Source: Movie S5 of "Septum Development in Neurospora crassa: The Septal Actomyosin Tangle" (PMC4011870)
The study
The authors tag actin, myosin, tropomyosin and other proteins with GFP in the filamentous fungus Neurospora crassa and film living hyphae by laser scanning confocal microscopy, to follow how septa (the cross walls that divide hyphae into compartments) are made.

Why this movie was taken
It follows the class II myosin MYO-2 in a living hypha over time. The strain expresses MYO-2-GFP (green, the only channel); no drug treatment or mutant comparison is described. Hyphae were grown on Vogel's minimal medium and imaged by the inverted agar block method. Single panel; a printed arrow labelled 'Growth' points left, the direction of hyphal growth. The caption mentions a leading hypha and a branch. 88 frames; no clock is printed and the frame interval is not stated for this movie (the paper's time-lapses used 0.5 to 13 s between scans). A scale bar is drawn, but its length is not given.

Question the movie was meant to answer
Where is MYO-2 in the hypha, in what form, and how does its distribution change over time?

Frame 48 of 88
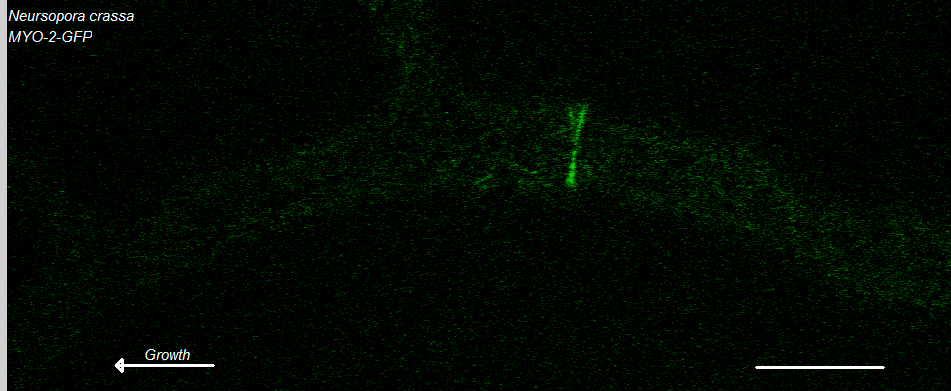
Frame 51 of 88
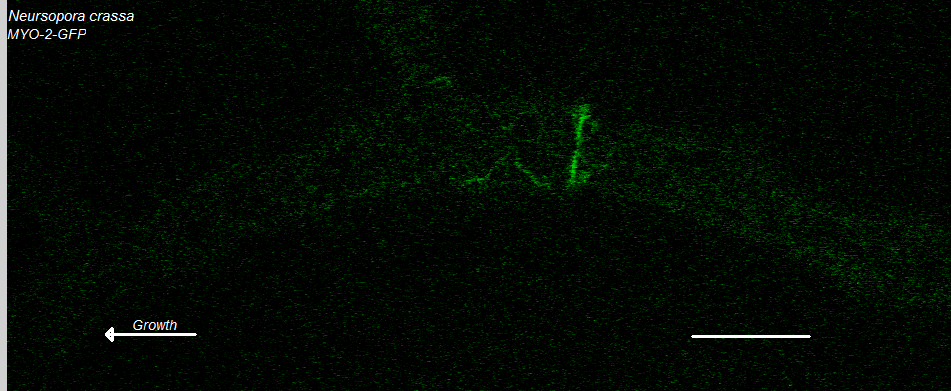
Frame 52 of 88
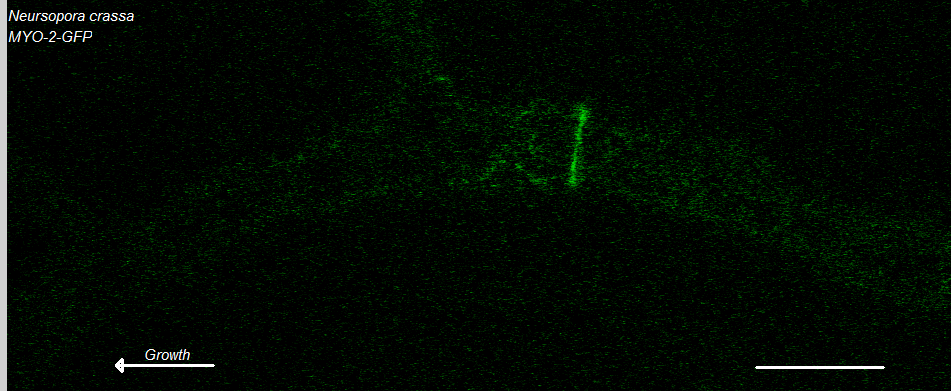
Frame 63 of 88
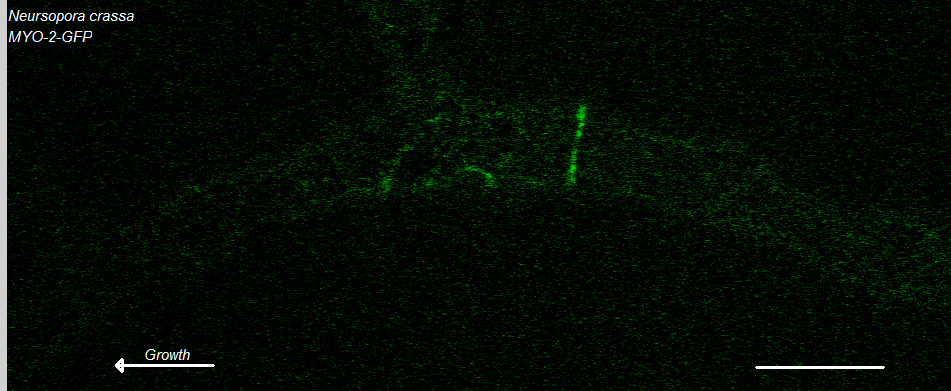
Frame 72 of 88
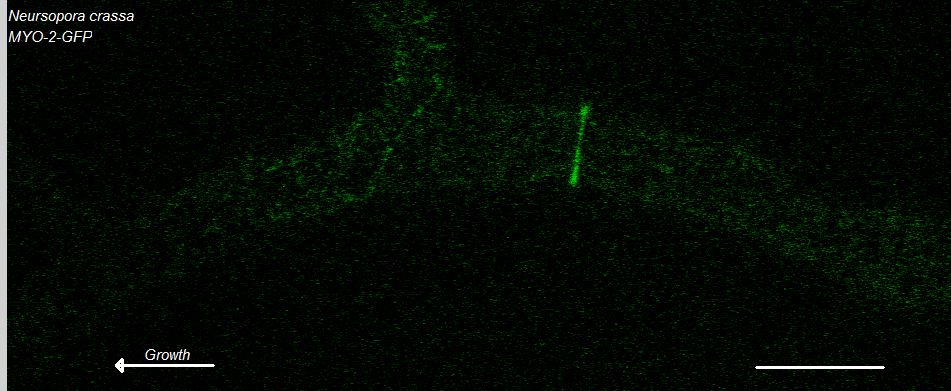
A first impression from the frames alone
A second MYO-2 network appears next to the completed, unconstricted ring and moves away tipward. Seen: streaks appear within about a hyphal width ahead of the ring from frame 48, and strands touch the ring at several times through about frame 61. The array then clears from beside the ring, reaches the junction, and moves into the leading hypha without making a second ring nearby. Known: in Aspergillus, myosin II strings leave septa after constriction. Unexpected here: it starts while the ring still spans the hypha. Inference: ring completion may release or trigger the next travelling network before closure.

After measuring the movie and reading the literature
Myosin net moves on from a new ring
In one fungal hypha a loose net of myosin appears just ahead of a finished but not yet closing ring and shifts toward the growing tip and a side branch, as the authors themselves report, although the strands we could track barely moved while the net as a whole advanced.

A Neurospora hypha divides itself by drawing a tangle of actin and myosin cables into a ring, which later closes. The finding concerns a second myosin net ahead of a ring that still spans the hypha.

Two needed tests cannot be run here: whether ring protein enters the net, and whether ring completion triggers it. Both stay untested.

What is seen, in one ring in one hypha, is solid. Strands appear on the tip side from about frame 48 and touch or nearly touch the ring at times through about frame 61. A noise-scaled strand index rises to 12-13 standard deviations beside the ring, then peaks at the junction, then in the leading hypha, and stays at noise behind the ring. The net also enters the branch. The ring is not closing: its chord dips and returns to full length. Background and cytosol brightness change at the same frames, so the exact start is uncertain.

This is the authors' own result. They state that part of the MYO-2 filaments travel to the next site after condensation. Figure 5 shows the same hypha with a full-width ring as strands leave. The caption includes the branch, and the Discussion proposes leftover filaments while allowing new assembly. Ring assembly about 2 min before constriction is also theirs, so departure before closure is expected. In Aspergillus, strings leave after constriction.

Several measurements go against the simple reading. The region ahead of the ring is near null for some frames between ring completion and the net, so continuity is weak. In the actin movies, 4 of 4 next tangles appear while a ring still spans the hypha, but only 1 of 4 starts beside it. Most important, the net as a whole advances 7-9 px per frame, while its trackable strands shift only 0-1.5 px per frame, in both networks of this movie; a synthetic 8 px shift was recovered correctly. I withdraw my draft statement that strands translate with the net. In this hypha the zone seems to move mainly by strands appearing in front and vanishing behind. That step is inferred: fast or short-lived strands could escape the correlation.

The paper describes travelling filaments and I found no MYO-2 strand speed in it; one search found no such report elsewhere. This is a small, single-movie refinement. The finding itself is in the source paper, and its trigger idea is untested.

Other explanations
1) Local de novo assembly at or toward the next site (about 0.3 as main source). For: S6 tangle first seen about 35 um from the ring, a branch tangle in S6 with no ring beside it in view, S1 tangles well ahead of the ring, slow strands. Against: the S5 zone starts near the ring and forms one track. It overlaps with the best reading. 2) Rigid transport of released filaments at the zone speed: disfavoured, trackable strands move 0-1.5 px/frame against 7-9; a sparse or fast-changing moving set could be missed. 3) Focus or gain change revealing permanent strands (about 0.05). For: changes at frames 46-60. Against: nothing behind the ring, and the zone leaves while background is high. It may alter onset time. 4) Ring completion as trigger: cannot tell; one sequence. 5) Ring sheds its own myosin: cannot tell; the ring/cytosol ratio follows the imaging change.

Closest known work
PMC4011870 (source, opened): same event and the release reading; differs in calling the filaments travelling and not claiming ring completion as trigger. PMC3281053 (opened): A. nidulans MyoB strings leave after ring constriction; same kind, later timing, other species. PMC3998894 (opened): Neurospora tangle to ring, wild type and mst-1; no travelling MYO-2 in passages read. PMC5077295 (abstract only, a check, not opened): fission yeasts expel actomyosin bundles during ring contraction, not before. Left as new: only the slow-strand, fast-zone measurement in one movie.

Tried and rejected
My first draft said strands translate with the zone; the motion test went against it, so it is withdrawn. Ring loss feeding the array: ratio 50-55, then 70-77, then mostly 50s with 60-66 at frames 79-84, following the imaging change. Ring constriction: chord recovers. S4 and S6 ring-length measures failed and are not used; ring state in actin movies is by eye. Absolute speed: scale bar length not given, so px/frame only. The synthetic motion control is rigid and clean, so it is an easy case.

